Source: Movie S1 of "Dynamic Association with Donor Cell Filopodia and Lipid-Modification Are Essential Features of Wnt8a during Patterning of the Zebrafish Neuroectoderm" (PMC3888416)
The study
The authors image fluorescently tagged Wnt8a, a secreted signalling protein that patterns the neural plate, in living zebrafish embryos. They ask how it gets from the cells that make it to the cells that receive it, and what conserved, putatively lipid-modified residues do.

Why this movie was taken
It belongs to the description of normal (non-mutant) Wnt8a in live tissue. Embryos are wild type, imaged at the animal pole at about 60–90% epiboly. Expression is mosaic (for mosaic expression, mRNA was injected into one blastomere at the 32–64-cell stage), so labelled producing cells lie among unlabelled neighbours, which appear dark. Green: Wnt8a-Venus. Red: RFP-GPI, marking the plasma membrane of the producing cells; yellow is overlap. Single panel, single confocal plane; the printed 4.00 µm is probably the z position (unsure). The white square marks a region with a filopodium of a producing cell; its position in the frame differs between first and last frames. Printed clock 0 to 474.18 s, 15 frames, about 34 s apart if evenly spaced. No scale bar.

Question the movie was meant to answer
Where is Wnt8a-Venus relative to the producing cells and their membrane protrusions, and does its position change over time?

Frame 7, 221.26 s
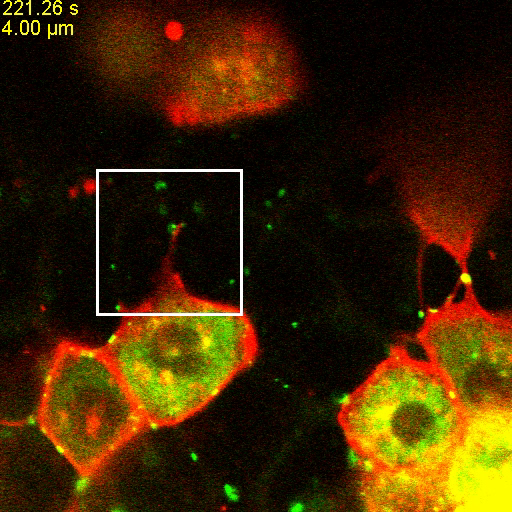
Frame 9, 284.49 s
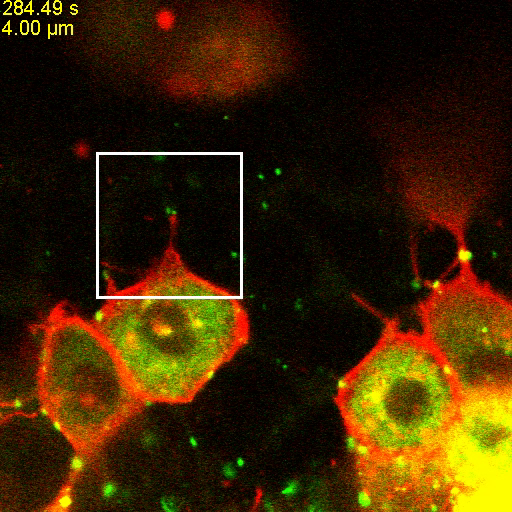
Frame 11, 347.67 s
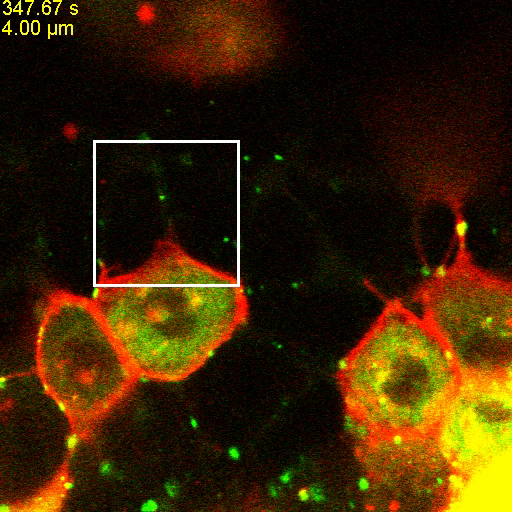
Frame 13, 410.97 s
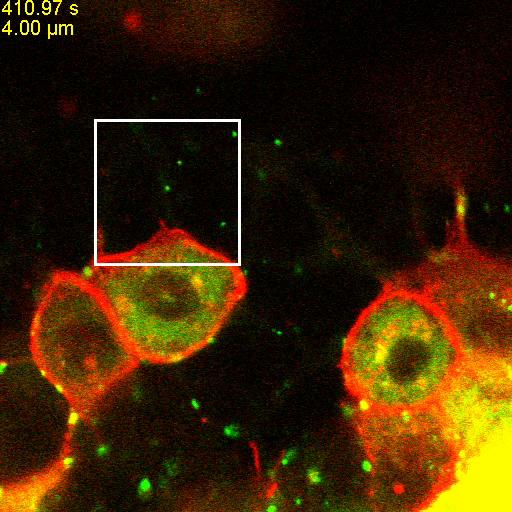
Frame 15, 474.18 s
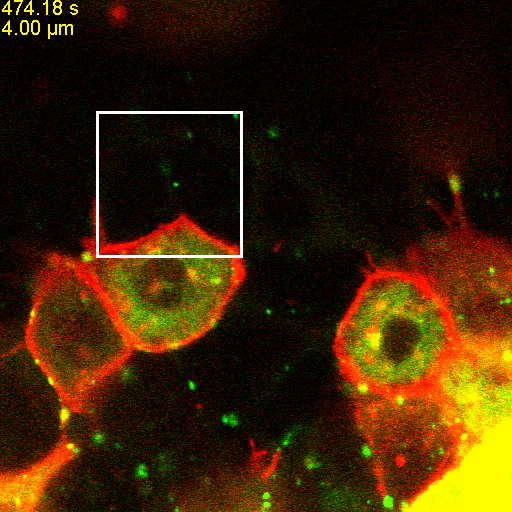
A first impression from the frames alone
Wnt8a left behind with producer membrane resembles retraction-fibre or migrasome-like deposition. Seen: as the shaft withdraws, Wnt8a stays outside, and two puncta near its former line carry RFP-GPI above that of most free puncta. An earlier tip punctum also parted from the shaft. Established: migrating cells can leave membrane bodies on retraction fibres, and migrasomes have been reported in zebrafish gastrulae. Inference: the load may come off because the protrusion retracts while its tip is anchored, rather than by handover on contact during extension. Retraction would then be the delivery step. A thread out of plane remains possible.

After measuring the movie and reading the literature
Released Wnt8a dots keep producer-membrane label after retraction
In one movie of one zebrafish cell pulling back one thin protrusion, the two Wnt8a dots that the authors marked as released still carried some of the producing cell's membrane label as they separated, although the paper says Wnt8a dots in the receiving tissue lack it.

What cannot be tested comes first: there is one movie, one plane and one filopodium, with no second membrane marker. Detachment, membrane scission and cause remain inference.

A Wnt8a-producing cell holds a filopodium among unlabelled neighbours. I asked whether Wnt8a stays behind when it withdraws, and whether producer membrane stays with it.

The withdrawal is real in the image plane. Corrected for tissue flow, the red tip moves 32.5 px toward its cell over frames 7-11 (95% interval 29.5-37.5), while the punctum on the shaft moves 6.5 px. An earlier tip punctum separates in frames 4-5, when the shaft tip moved only 7 px.

Both separating puncta, 2 of 2, carried excess membrane label at separation. In the later one the red-to-green ratio is 0.27 over six frames, with red and green peaks within 1 px. All 12 control tracks lie at 0.04-0.118, and 17 of 17 detached puncta-frames near the same filopodium are below 0.2. Simulated colour compression gives about 0.10, the control level. So most free puncta show no RFP beyond artefact, and this one does.

Several measurements count against the stronger reading. The earlier punctum's label fades as it leaves focus. The later one moves 17 px toward the cell after frame 11. A third RFP-positive punctum moves 34 px outward and cannot be traced securely, so I do not count it. Six of 168 control puncta-frames also reach 0.2. The shaft dims before vanishing while focus drifts. An injection test excludes an in-plane thread of peak about 10 grey levels or more, but not one out of plane.

The source already says these puncta are released as the filopodium retracts, and Fig. 1H marks the same two. That half is not new. It does not report RFP in them; it says receiving-tissue puncta lack RFP-GPI and uses this against membranous release. My controls agree for the majority.

The nearest paper opened reports zebrafish Wnt5b-Ror2 transfer with a membrane marker, interpreted as a tip vesicle, with handover before retraction. What is left as new is membrane label in the two Wnt8a puncta of this filopodium. Neither a migrasome nor retraction as the delivery step is supported. This is a new, single-filopodium case of a known kind. The planes not shown, if kept, or a fast z-stack with a second producer-membrane marker, would decide between a severed fragment and a hidden thread.

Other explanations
1. Still attached through an out-of-plane filopodium (about 30%). FOR: the shaft dims before vanishing (peaks f9 137-151, f10 about 55, f11 24-57); the focal plane shifts; P1 stays about 31-38 px from the apex in f12-15 and moves toward the cell. AGAINST: P1 stays sharp; the gap shows no significant red line and its haze is mostly greener than the shaft. Only an in-plane thread is excluded.

2. Wnt8a handed over without producer membrane (about 8% for P1; may hold for most puncta). FOR: 12 of 12 control tracks and 17 of 17 local detached puncta-frames are at control level; early punctum's red fades. AGAINST: P1's persistent red.

3. Chroma compression or Venus bleed-through (about 3%). AGAINST: predicted 0.06-0.11, equal to controls; both would affect all puncta.

4. A pre-existing double-labelled particle passing the shaft (about 4% for P1; likely enough for P2 that P2 is not counted). FOR: 6 of 168 control puncta-frames reach 0.2. AGAINST: P1 is followed from the shaft in f7-9, with some ambiguity in f9.

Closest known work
Nearest opened: PMC10764289 (passages; its Extended Data figure and video were not seen). Zebrafish embryo: cytoneme forms, Wnt5b-Ror2 is handed over, the protrusion then retracts within 4 min, and mem-BFP accompanies the cargo, 'suggesting a transfer of the cytoneme tip vesicle'. Same: Wnt leaving a filopodium with a producer-membrane marker. Differs: Wnt5b with Ror2, and handover before retraction.

PMC3888416 (opened, source): same event and same timing with retraction; differs in saying receiving-tissue puncta lack RFP-GPI.

LEFT AS NEW: RFP-GPI in the two Wnt8a puncta of this filopodium, at odds with the source's general statement.

PMC6086664 (opened passages): Wnt8a cytonemes via Ror2; no membrane left behind in what I read. PMC11257967 (opened passages, review): filopodial tip scission by pulling on contact; vesicle release 'unknown' for zebrafish Wnt8a filopodia. PMC10698254 and PMC11081009 (opened passages): zebrafish gastrula migrasomes, and their difficult distinction from filopodial tip vesicles. PMC8816744 (opened passages, review). PMC10585809 (abstract only): shed macrophage filopodial tip vesicles. Stanganello et al. 2015 not found by search, not opened; may be a closer match.

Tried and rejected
Chroma subsampling: simulated, too small. Size and brightness bias: matched controls. Local background: 17 nearby detached puncta-frames all below 0.2. Drift imitating retraction: bootstrapped tissue frame. Thread: injection test excludes an in-plane thread of peak about 10 or more, not an out-of-plane one; an earlier line profile had shown a weak broad haze. Replicates: right and left filopodia gave no clean left-behind event (visual only). Red-green correlation over all puncta was weak, r=0.29. Dropped: P2 as a counted left-behind punctum, the migrasome label, 'anchored' as a general description, and retraction as cause. Not possible here: z-stack, second marker, perturbation, second movie.

